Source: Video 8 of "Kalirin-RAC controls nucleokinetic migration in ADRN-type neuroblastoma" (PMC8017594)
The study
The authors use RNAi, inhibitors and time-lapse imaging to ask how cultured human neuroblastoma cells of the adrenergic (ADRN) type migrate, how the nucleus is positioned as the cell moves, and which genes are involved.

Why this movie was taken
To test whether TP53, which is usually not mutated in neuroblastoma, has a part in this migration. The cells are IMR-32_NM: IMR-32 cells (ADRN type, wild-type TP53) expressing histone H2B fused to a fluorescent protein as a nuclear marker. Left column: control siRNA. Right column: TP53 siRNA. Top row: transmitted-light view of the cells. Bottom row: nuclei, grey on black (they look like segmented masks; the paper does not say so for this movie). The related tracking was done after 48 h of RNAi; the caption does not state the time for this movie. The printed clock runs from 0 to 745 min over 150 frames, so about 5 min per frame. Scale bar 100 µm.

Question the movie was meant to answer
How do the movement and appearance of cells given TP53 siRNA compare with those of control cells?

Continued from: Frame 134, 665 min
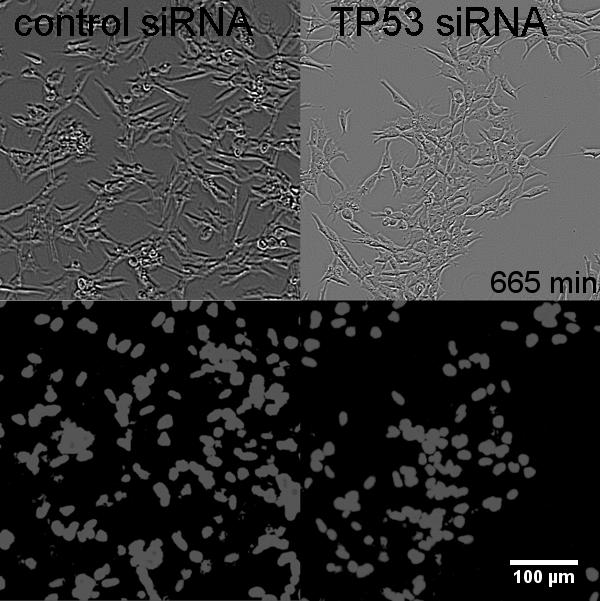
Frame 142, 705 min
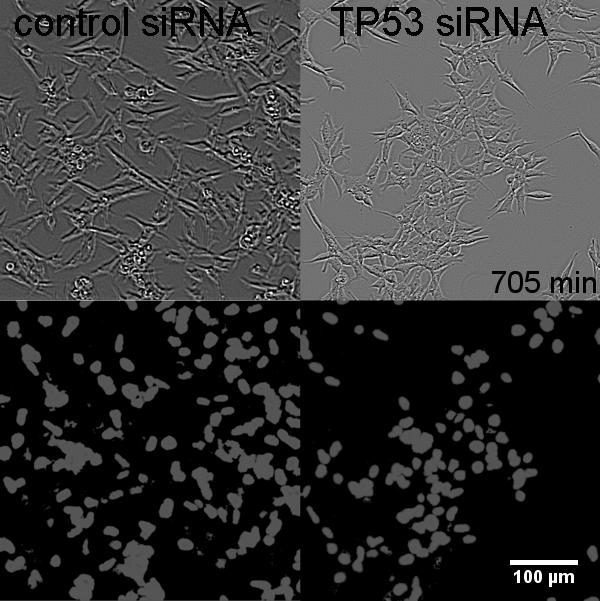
Contraction is again gathering cells whose outer tips still hold the substrate. At the open border, p53-depleted cells drew together into a star by about 690-700 min, with several nuclei packed near its centre and spread tips pointing outward, as in the earlier star. The outlying cell still lacks an H2B mask, but its thin process now reaches back almost to this star. It could be a tether or a new protrusion. The thick spindle that had failed to join the upper group stayed put, its nucleus shifting only about 10 µm, and a lone cell left its gap, probably joining the adjacent group. One knockdown cell that had stayed round since about 625 min was replaced by two small round bodies at about 675 min, possibly a division; they were then lost among neighbours.

In the control, the nuclear arc broke up by 680 min and some nuclei repacked as a short column, while long aligned cells and processes, with few nuclei along them, crossed into the former gap. The long-followed heap stayed compact until about 690 min, then flattened into an elongated patch roughly 15 µm away, so its packing was reversible. The lower heap remained packed. Control nuclei moved about twice as far, a median of 10 µm per 15 min against 5-6 µm.

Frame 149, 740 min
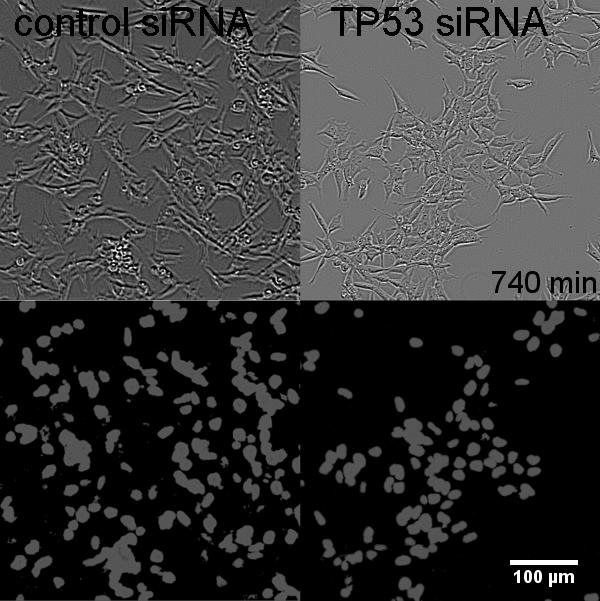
Traction toward the open substrate is now pulling p53-depleted cells back out of their cluster. The star at the border opened by 740 min: its packed nuclei separated into two arms, each tipped by outward-pointing spindle cells. The outlying cell's thin process spanned almost the whole gap to the star at about 710 min, and the line was broken by 715 min, so it was not a lasting tether. At the network's upper edge, a spindle cell came free at about 720 min, was briefly polygonal and then became a short spindle, its nucleus only about 25 µm away. Release and reshaping can thus precede much nuclear travel.

Control cells keep gathering instead. The nuclei around the long-followed heap repacked within five to ten minutes and stayed compact, while others lined up in a long column by 740 min, probably through cell contacts.

Across the movie, both populations migrate in bursts, but followed nuclei cover less ground after TP53 siRNA: the median displacement per 15 min began at about 7 against 8 µm and is now about 5 against 10 µm. Knockdown cells also stay flatter and heap less, but density differs, so p53 cannot be held responsible from these views alone.

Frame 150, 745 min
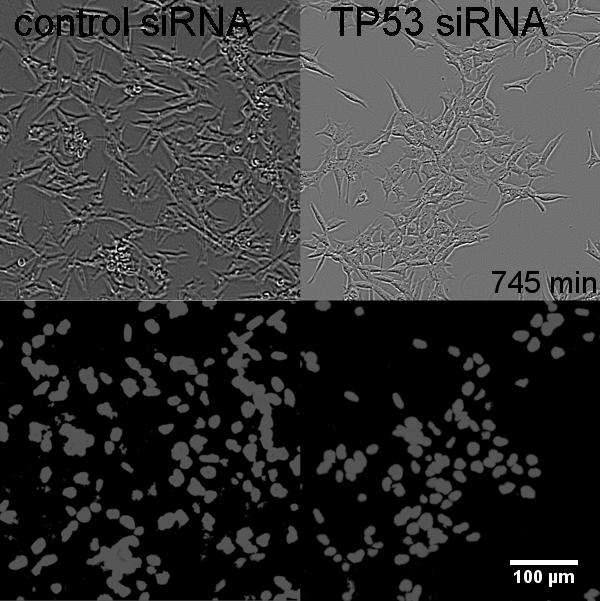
Both populations are still remodelling their contacts as the movie ends, and five minutes is enough to reshape a cell without moving its nucleus far. The p53-depleted cell that had come free extended into a longer spindle with a forked, spread end, while its nucleus stayed almost in place; protrusion again precedes nuclear transport. A small knockdown cell below the network rounded up and shifted only about 15 µm, too briefly to tell loss of grip from mitosis. The opened star kept its two arms.

In the control, one elongated nuclear patch shortened and shed a nucleus, and another divided, while a short file of nuclei shifted to link with a neighbouring patch. The long-followed clump and the long column stayed packed.

My reading is unchanged: given TP53 siRNA these cells still migrate in bursts, and some leap as far as control cells, but their nuclei are typically displaced less. Their flatter, less heaped state remains confounded by density, and a single field cannot tie either difference to p53.

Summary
These neuroblastoma cells move by extending processes that grip the substrate or a neighbour, then contracting, so the nucleus follows in bursts or the cell recoils when a grip fails. Actomyosin or microtubule motors probably supply the force, though neither is labelled. Both populations did this from start to end, but nuclei covered less ground after TP53 siRNA. Among those cells, one border cell advanced until 100 min, then snapped back about 60 µm within five minutes; another let go of the cells at its far end at 195-200 min. Groups formed stars (240 and 690-700 min) that later merged or opened. Small islands joined the main group by 360 and 470 min, and by 630 min most cells formed one broad network with open substrate beside it. Control cells formed and broke files, chains and a ring (485-520 min). Their round, refractile cells stayed in heaps that grew larger and that neighbouring groups probably carried, including a 50 µm shift mostly between 330 and 360 min; large heaps remained at 745 min.

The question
Cells given TP53 siRNA still migrate, alone and in groups, with runs, pauses and reversals like those of control cells, but they move less. Nuclei that could be followed had a median net displacement of about 10 µm in 30 min, against 16 µm in the control, with shorter paths (3.2 against 4.1 µm per 5 min) and less straight ones. The gap holds among nuclei with similar numbers of neighbours, grows from about 7 against 8 µm per 15 min at the start to 5 against 10 µm at the end, and agrees with how long the nuclear masks keep overlapping their former positions. In appearance, TP53 siRNA cells are flatter and more polygonal, with mostly separate oval nuclei, whereas control cells are narrower and heap more (compare 0, 360, 630 and 745 min). The shape contrast exists from the first frame and is confounded by lower density and different image contrast. With one field per condition and no visible proof of knockdown, neither difference can be assigned to p53 with certainty.

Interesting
1. Control heaps persist, enlarge and travel with adherent groups, while such heaps are scarce after TP53 siRNA. They could be poorly attached or dying cells, so basal p53 might affect survival or adhesion. Transport is fairly likely; a p53 link is a guess. Test density-matched cultures with a caspase reporter, viability dye and a second siRNA or p53 rescue.

2. Processes cross gaps while nuclei lag (630 and 740-745 min), and nuclei sometimes leap, as by about 60 µm at 100-105 min and 50 µm at 290-295 min. Both leaping nuclei lay apart from others, so I am confident of them as well as of the lag. Protrusion and nuclear transport may be separately controlled, and less frequent or less persistent nuclear advance could explain the smaller displacement after TP53 siRNA; that is a guess. Image actin and microtubules with H2B, then inhibit myosin II or dynein, or cut processes by laser.

3. A lone TP53 siRNA cell rounded and re-spread twice (round at about 480-490 and 540-545 min) without visible daughters, then rejoined the network by about 605 min. Transient de-adhesion is likelier than mitosis because each rounding was brief, but its mask was nearly absent. Another cell, round from about 625 min and followed by two round bodies at 675 min, is a better candidate for division. Raw H2B with a cell-cycle reporter and a focal-adhesion marker would decide.

